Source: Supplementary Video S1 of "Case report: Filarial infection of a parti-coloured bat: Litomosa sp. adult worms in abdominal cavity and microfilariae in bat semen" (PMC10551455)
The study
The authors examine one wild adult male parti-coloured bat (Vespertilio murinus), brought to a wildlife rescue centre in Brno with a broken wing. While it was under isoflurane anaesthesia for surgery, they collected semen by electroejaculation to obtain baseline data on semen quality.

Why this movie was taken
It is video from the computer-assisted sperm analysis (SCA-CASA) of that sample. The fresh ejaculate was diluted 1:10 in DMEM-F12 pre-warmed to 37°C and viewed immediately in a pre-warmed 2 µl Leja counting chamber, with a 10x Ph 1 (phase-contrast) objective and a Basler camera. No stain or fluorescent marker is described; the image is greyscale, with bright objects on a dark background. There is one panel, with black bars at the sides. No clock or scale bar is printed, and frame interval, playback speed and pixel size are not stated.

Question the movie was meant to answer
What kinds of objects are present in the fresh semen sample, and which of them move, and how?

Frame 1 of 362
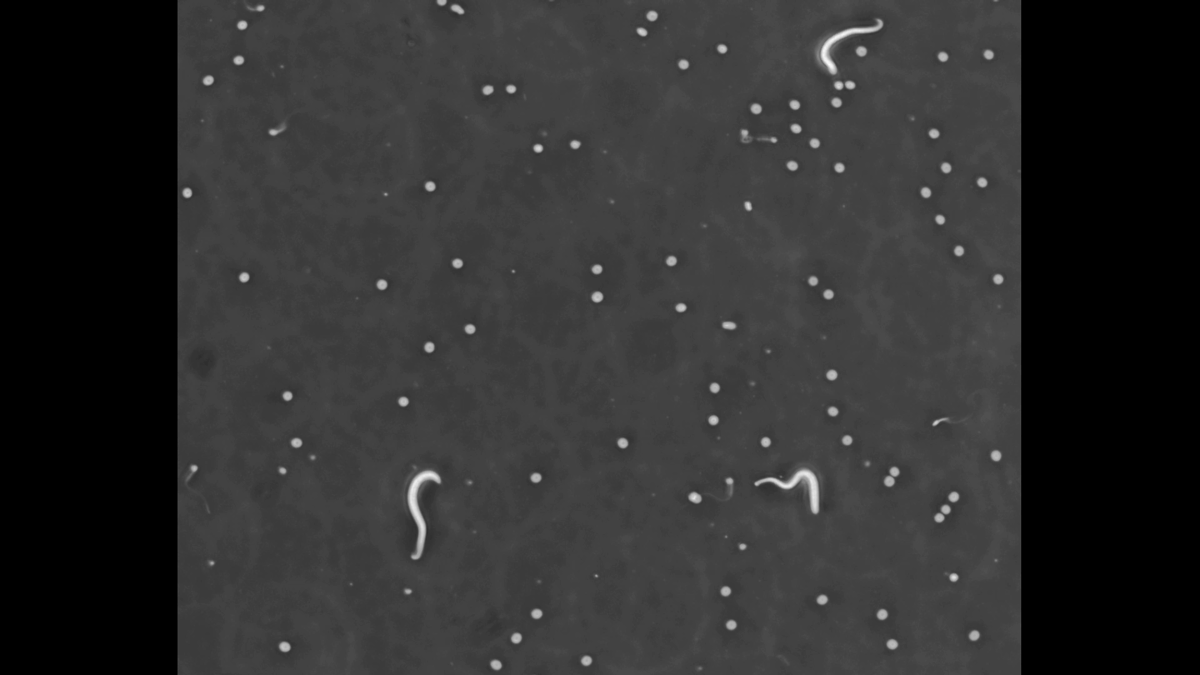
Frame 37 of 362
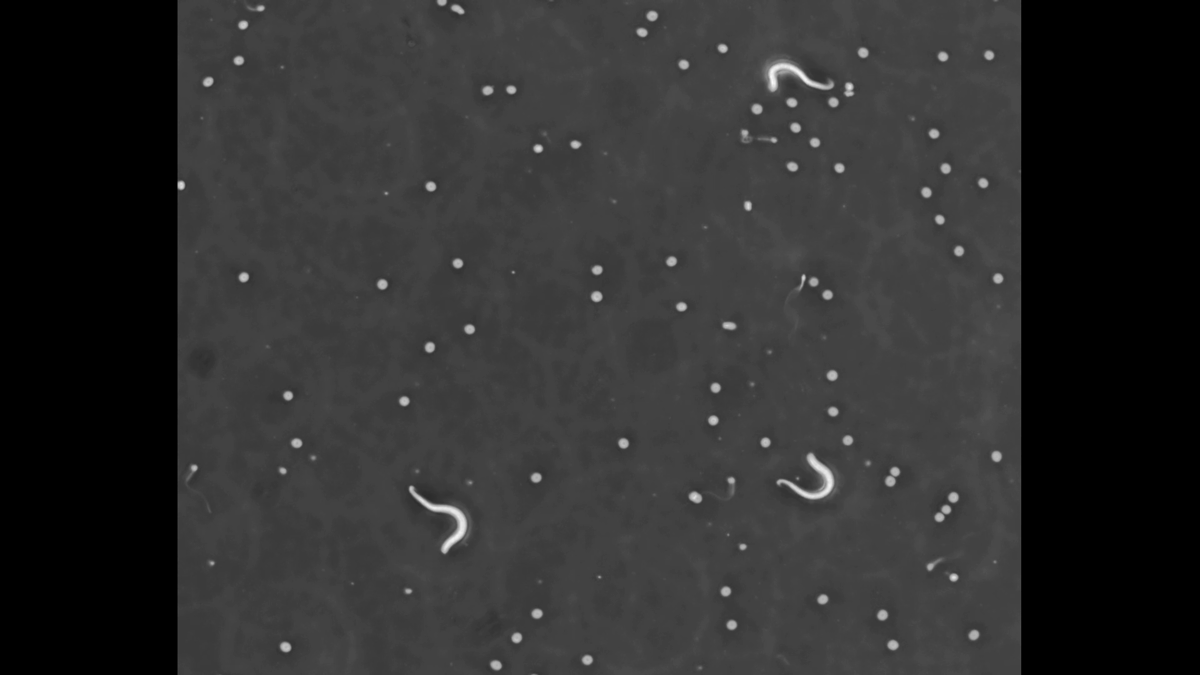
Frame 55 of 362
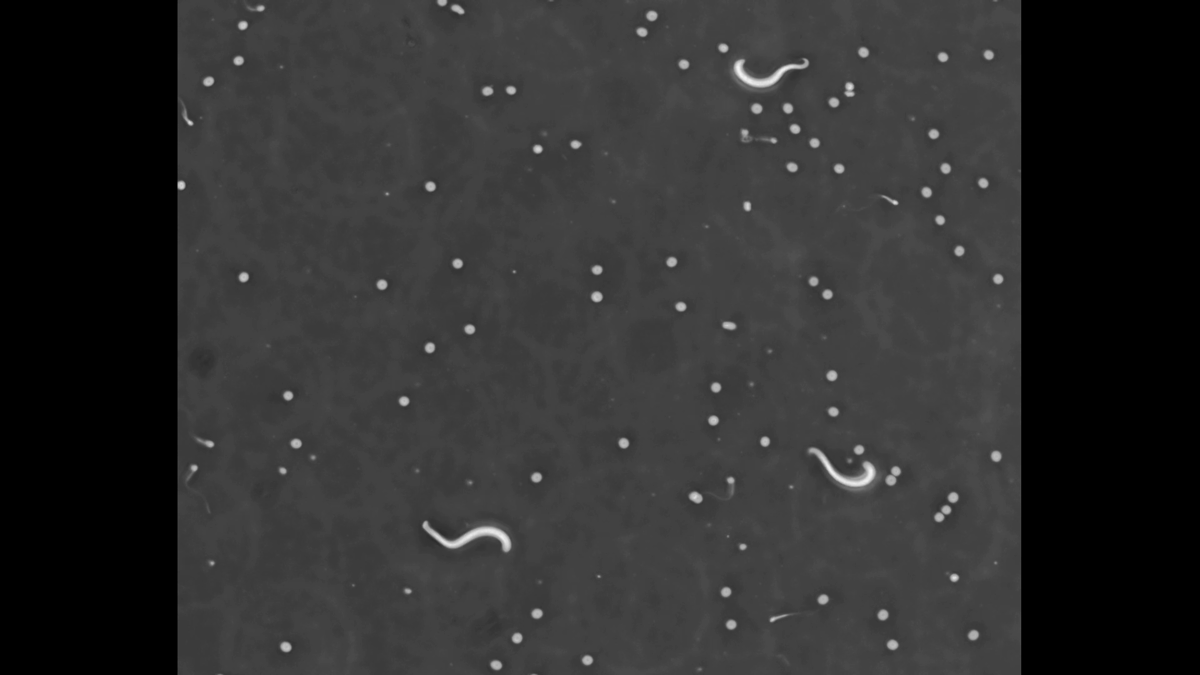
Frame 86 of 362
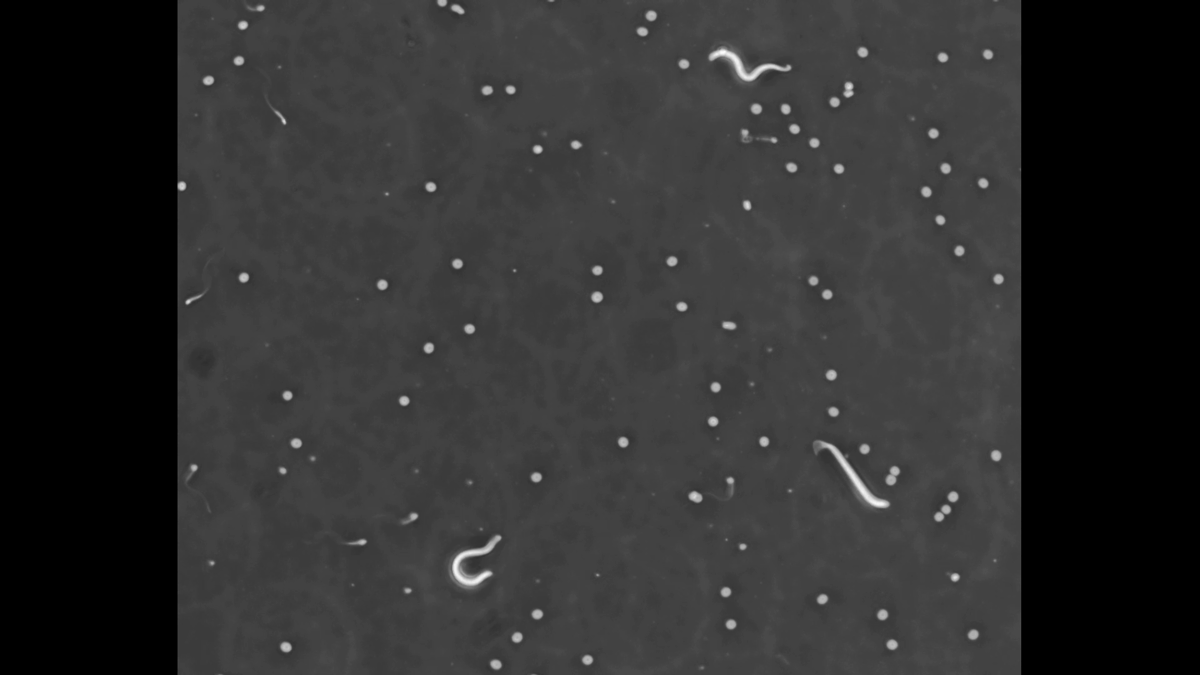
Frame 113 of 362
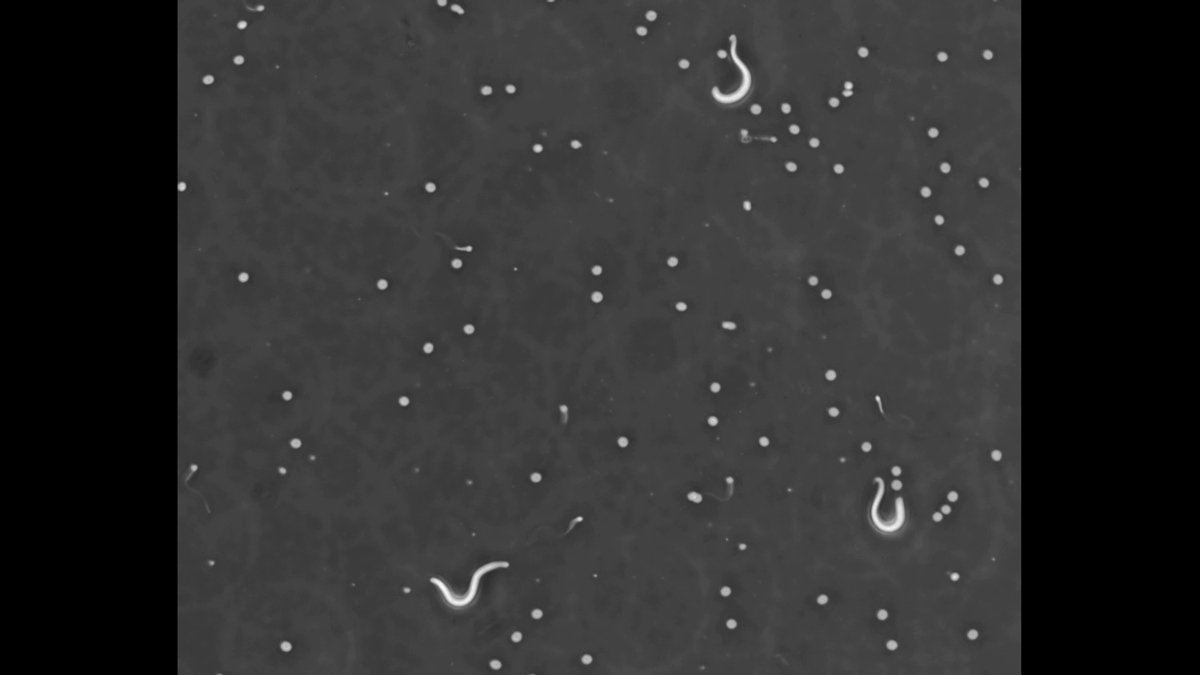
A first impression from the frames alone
The worms are far too numerous relative to the erythrocytes to have arrived simply as leaked blood. This field holds three live worms, roughly 70 to 80 round cells by eye, and only about ten recognisable sperm. If the round cells are erythrocytes, that is about one worm per 25. Mammalian blood carries several billion erythrocytes per ml, so blood mixed in proportionally would need more than 10^8 larvae per ml, which is physiologically implausible. The notes left open whether larvae leaked in with blood or were already in the genital tract. The ratio argues for local enrichment in the tract or its tissue fluid, or for very strong field selection or erythrocyte loss. The operator may well have chosen a field with worms, so one field gives only a suggestive ratio. The apparently intact round cells argue against massive lysis but do not exclude it.

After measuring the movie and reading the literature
Too many worms in bat semen for blood?
The one filmed field of this bat's semen holds 3 live larval worms to about 72 discs that look like red blood cells, too many worms for evenly mixed blood, but one possibly hand-picked field cannot rule out blood in which the worms were clumped.

What cannot be tested comes first: there is no blood film from this bat, no random-field count and no stain for the round cells. Everything below concerns one bat, one field and three worms.

The count holds. Three worms are present in 362 of 362 frames, with a median of 67 isolated round cells, about 72 including doublets and hidden ones: roughly one worm per 24. The cells are probably erythrocytes. They are uniform, some are dimpled, and 2 of 12 objects in the area swept by worms turned from discs into rods or dumbbells, while twelve controls stayed round. Most swept cells did not turn, and a focus or processing shift late in the movie shrank every control outline, so identity is likely rather than shown.

The inference is sound in its simple form. Blood with one worm per 24 red cells would be 18-50% worm by volume and hold about 3e8 larvae per ml, against about 2e6 in the heaviest untreated jird infection of a related species. Had the operator filmed the best of some 330 fields in a randomly mixed sample, about 1e7 per ml would still be needed.

It weakens when field choice and clumping act together. With strong clumping the requirement drops to 2e6 per ml, the jird maximum, and below that with extreme clumping. A selected field also lowers the possible worm density of the semen to an ordinary heavy blood count, so red-cell loss cannot be dismissed on density alone. These are not idle worries: the semen was highly viscous, and the field shows about ten sperm where the reported concentration predicts about 184.

The source paper supports a local source by other means. Its histology shows larvae in testicular and epididymal connective and fat tissue, and the text reports none in lung, liver or kidney sections or their vessels. But that tissue was taken about three weeks later, and no marked larva appears inside a duct, so how they reach semen is unseen. A later survey by the group found filarial DNA in 67% of males' testes and also in other organs, which cautions against genital specificity. Local vessels rich in larvae also remain possible.

Judgement: the observation is confirmed. Evenly mixed systemic blood is implausible as the source. A genital reservoir is the best explanation, at about 60%, resting mainly on the published histology. The paper already implies that conclusion; what remains new is a simple contamination check, which one field cannot settle.

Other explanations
1. Evenly mixed systemic blood, red cells intact, field not selected: contradicted by ratio and volume. About 1%; with field selection but random mixing about 3%.
2. Blood leak with clumped worms and a hand-picked field: for, viscous sample, 18-fold sperm deficit, and strong clumping brings the need to or below the jird maximum; against, it needs both, plus a jird-extreme infection or very strong clumping. About 15%.
3. Blood leak with most red cells lysed: against, cells look intact; for, with a selected field the worm density alone is within known blood counts. About 6%.
4. Larvae sequestered in local genital vessels: for, they accumulate in organ vessels in mice; against, larvae in Figure 2 look extravascular to me. About 9%; it is local enrichment, but by blood.
5. Discs are not erythrocytes (round germ cells, droplets): against, dimples and 2 of 12 flips; for, no stain and a slightly large size. About 6%; the ratio would then say nothing about blood.
6. Contamination: against, adult worms and testicular larvae of the same species in this bat. About 1%.

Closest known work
Nearest: PMC10551455 (opened; source), same bat and same implied local source, from histology. Left as new: only the larva-to-disc ratio as a blood-contamination check, with its limits.
PMC11920757 (opened passages; same group, 27 V. murinus): filarial DNA in testes of 66.7% of males, but also in heart, spleen, kidney and liver, read as circulating larvae, with no significant difference among those organs. This goes against genital specificity in the species; no semen counts.
PMC6334906 (opened passages): L. sigmodontis jirds, 62-19,592 larvae per 10 ul blood, geometric mean 1,699.
PMC3671463 (opened passages): microfilariae accumulate in lungs, liver and spleen, including vessels; supports rival 4.
PMC4709050 (opened passages): Litomosa microfilariae seen on thin blood smears of Malagasy bats, so blood is a normal site; no density.
PMC10891711 (opened passages): erythrocyte diameter 5.3 um in one bat, Otomops.
PMC3001207 (listing only): cites microfilariae in human epididymal aspirates. No other paper on microfilariae in mammalian semen surfaced.

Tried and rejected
A check returned nothing; its density and field-selection sums were rerun as a check. Global shape tracking mixed in sperm and doublets, so swept cells were compared with 12 fixed controls. Counting sperm by head area failed after about frame 220-240 because outlines shrink, so sperm are counted by eye. Tested whether the paper's sperm concentration might have counted the discs: discs plus sperm give about 1.4e8/ml, not 3.05e8, and 60% motility does not fit; rejected. My earlier claim that worm density in semen by itself rules out lysis was dropped, because it fails if the field was selected. No published microfilaria density in bat blood found.

